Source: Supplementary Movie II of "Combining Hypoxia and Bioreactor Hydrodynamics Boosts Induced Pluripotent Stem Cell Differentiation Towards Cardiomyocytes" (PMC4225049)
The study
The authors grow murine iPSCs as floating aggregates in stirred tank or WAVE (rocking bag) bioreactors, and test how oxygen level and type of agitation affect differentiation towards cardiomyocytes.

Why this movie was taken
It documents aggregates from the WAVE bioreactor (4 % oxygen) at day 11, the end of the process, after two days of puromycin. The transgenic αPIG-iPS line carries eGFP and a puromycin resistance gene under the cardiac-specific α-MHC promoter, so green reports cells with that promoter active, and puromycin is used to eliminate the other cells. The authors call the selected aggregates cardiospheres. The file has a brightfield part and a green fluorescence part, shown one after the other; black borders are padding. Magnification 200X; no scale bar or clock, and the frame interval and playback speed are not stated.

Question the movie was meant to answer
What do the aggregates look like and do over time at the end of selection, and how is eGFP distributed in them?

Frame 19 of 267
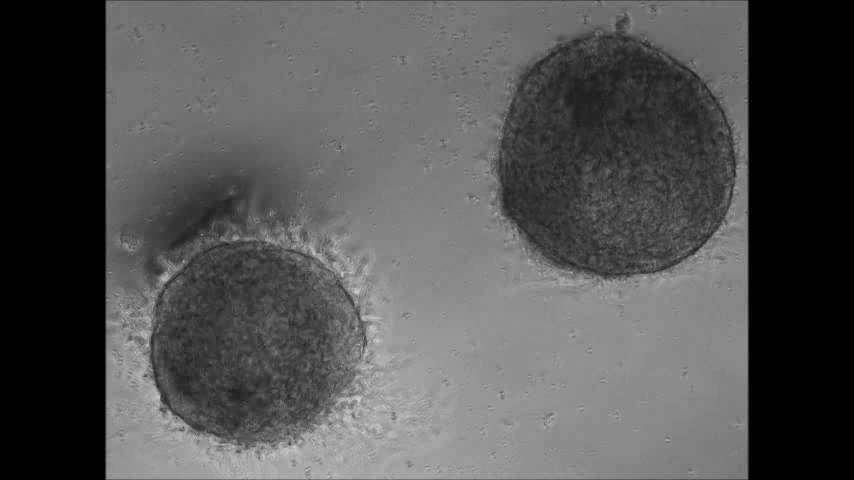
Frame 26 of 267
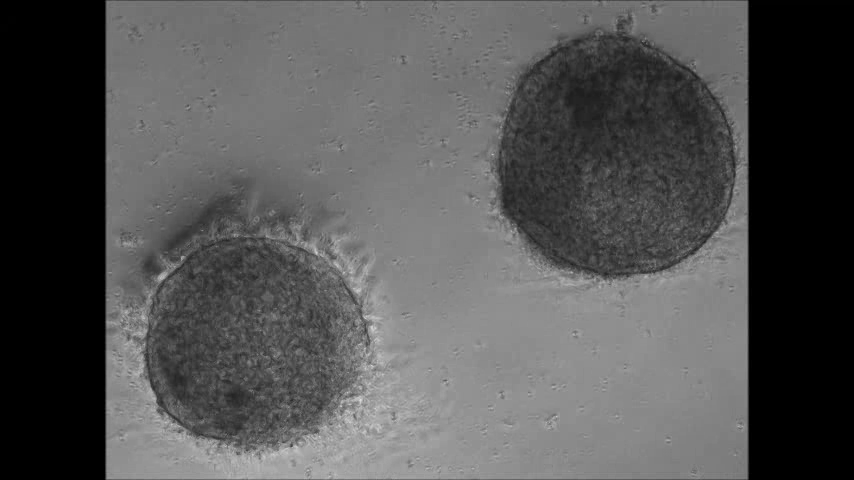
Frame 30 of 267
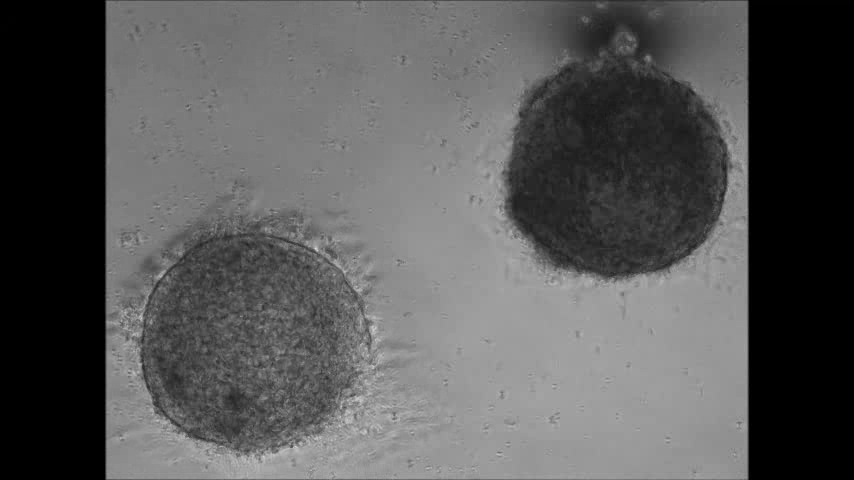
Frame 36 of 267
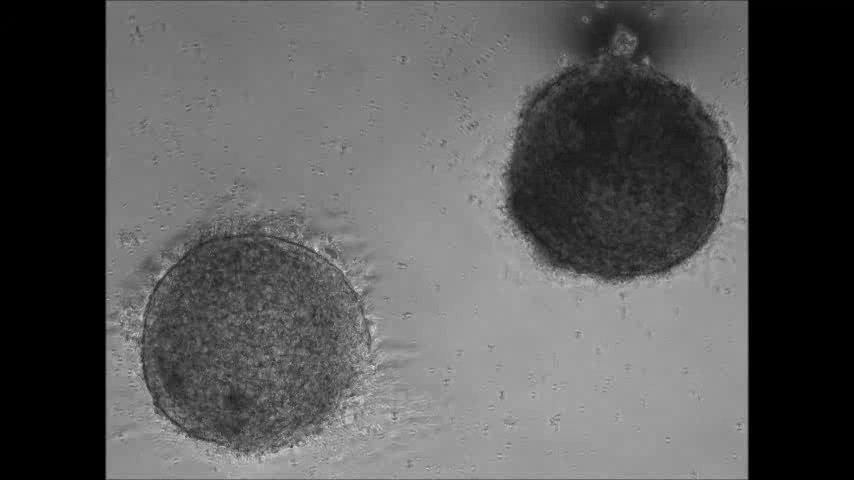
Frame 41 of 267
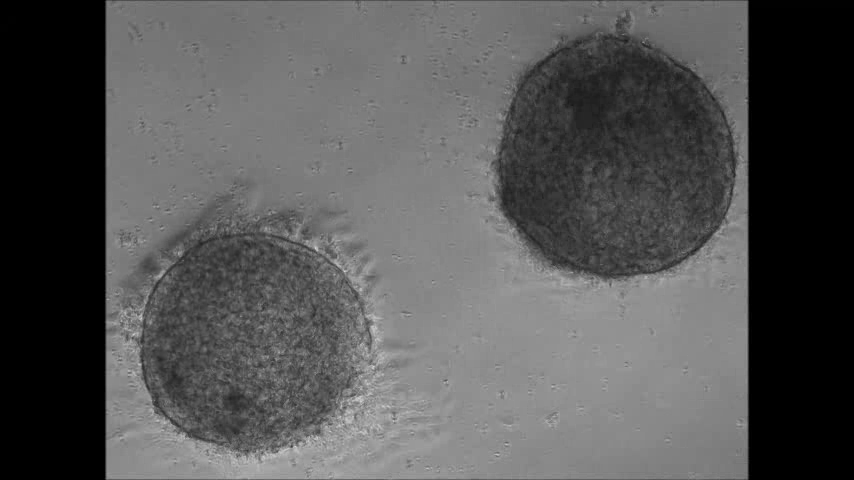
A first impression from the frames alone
Each beat casts a broad, reversible shadow well beyond the visible tissue and coat. Seen: when the paler sphere is contracted (frames 19, 60, 94-101), a smooth dark zone spreads from the coat into apparently empty background, and the background on the opposite flank brightens. The darker sphere does the same around its clump (frames 30, 36, 82). The shadow fades with relaxation and returns at a similar place on each beat. Faint streaks also run outward from the paler sphere beyond its coat. The earlier notes treated this as tilting of attached debris, but it reaches past the debris. Inference: contraction may bend something transparent that refracts light, such as a secreted matrix film, a mucous or DNA-rich layer from dead cells, or the liquid surface if the spheres sit in a shallow film. A film would mean that the cardiospheres do mechanical work on an unseen connected material.

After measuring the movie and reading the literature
Background light flickers as heart-cell balls beat
Each time one of two balls of heart cells contracts, the seemingly empty background around it darkens on one side and brightens on the other in step with the beat, probably because lamp light is bent by a moving liquid surface, although slight movement of specks means a hidden film is not fully excluded.

Two balls of heart cells beat in this movie, and the empty background beats with them. The first reader saw this correctly. The paler sphere darkens the background to its north-west from 118 to 79 grey levels on 3 of 3 beats, while the south-east brightens. The darker sphere does likewise on 2 of 2 complete beats, and background more than two radii away rises from 130 to about 150. The shadow follows sphere radius closely (r = 0.99 for the paler, 0.92 for the darker). Exposure or lamp flicker would not push regions in opposite directions.

The cause was not tested and cannot be from this file: liquid depth, vessel and stains are missing. Two tests were possible. If a film were pulled, specks and the neighbour should move. Specks that stay recognisable shift by a median 0.10-0.25 px and the neighbour by at most 0.4 px, against 7-8 px at the sphere margin. But the median is inward in 6 of 6 contracted frames, 24 % of these specks move over 1 px against 14 % at rest, and another tracker reads up to 1.1 px. Weak pulling is not excluded.

If the direction of light changes, the relief of small specks should change where shading is strong. On the darker sphere's beats it does: about a third of specks in shaded areas invert, almost none in unshaded areas. On the paler sphere's beats the loss of relief does not follow shading. The pattern repeats between beats, so it is not compression noise.

I favour refraction at a shallow open liquid surface moved by the contracting sphere, at about 60 %. It accounts for brightening far away and for the change around the resting neighbour. Against it, the two patterns differ in axis by about 58 degrees, and the 24-well volumes given for counting aggregates would, if used here, probably cover a sunken sphere. Tilting debris probably deepens the near shadow, as a streak and a clump lie there. Collagen I is present on day-11 aggregates, but nothing shows it spreading through the medium.

The effect did not appear in two other movies, but one is crowded and the other a flat monolayer, so this is weak evidence. The parts of the paper read, Figs 1 and 4-7 and the supplement text do not report it. Deflection of condenser light by a static meniscus is known. What remains is a caution: in movies like this one, background brightness can carry a beat signal and is not a fixed reference. A closed, filled chamber would decide it.

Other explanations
1. Out-of-focus debris or coat flap tilting with the beat (main cause about 17 %). For: a dark oblique streak on P and a clump on D lie where the shadows are darkest; this could also explain why the lobe axes differ. Against: does not readily explain brightening more than two radii from D or inverted relief of distant specks.
2. Transparent matrix, mucus or DNA film (about 15 %). For: median speck shift inward in 6 of 6 contracted frames, up to about 1 px near P; P-beat relief loss could be partly a real shift of about 1 px, since a 1 px warp alone gives 0.48; collagen I on day-11 WAVE aggregates (Fig. 5c); faint streaks around P. Against: most specks and the partner sphere barely move while the margin moves 7-8 px; the streaks were not shown to be a film; collagen is shown on the aggregate only. Illumination tilt can also shift defocused specks, so the shift does not decide. A skin on the liquid surface would look like the best explanation.
3. The sphere acting as lens or scatterer, or focus change (about 5 %): fits the rim halo and darker interior, not D's far field.
4. Exposure, lamp or compression (about 3 %). Against: regions change in opposite directions, graded with radius, speck changes repeat between beats.

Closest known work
Nearest opened: PMC10082838, curved liquid surface in wells deflects condenser light and spoils phase contrast. Same: surface slope changes illumination. Differs: static meniscus at the wall. What would be left as new is only that a beating sphere may modulate it, which is untested here. PMC10643565 (opened): beating cardiomyocyte clusters in hydrogel, brightfield, index-matched bath; passages read mention no beat-linked background shading. PMC9317764 (abstract only): dark annulus from meniscus refraction, no cells. PMC7192581 (abstract only): spheroids pulling an added collagen gel, with measured displacement. Nine title-and-abstract searches found no report of beat-driven background shading; a limited search.

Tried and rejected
Dark-rim radius was noisy (r 0.70), replaced by a ridge radius. First speck tracker's control was faulty (0.5 px read as 1.4 px on an already contracted frame); replaced with a warped resting frame. Prediction that relief change follows local shading: held in 3 of 3 D frames, failed in 3 of 3 fully contracted P frames. Fall-off exponents disagree (3.8 for P, 0.65 for D) and are not interpreted. Radius tracking in Movie I too noisy. Green-phase background is flat at 1.7-2.4 levels but too dark to test anything. Movie IV dark-pixel test failed.

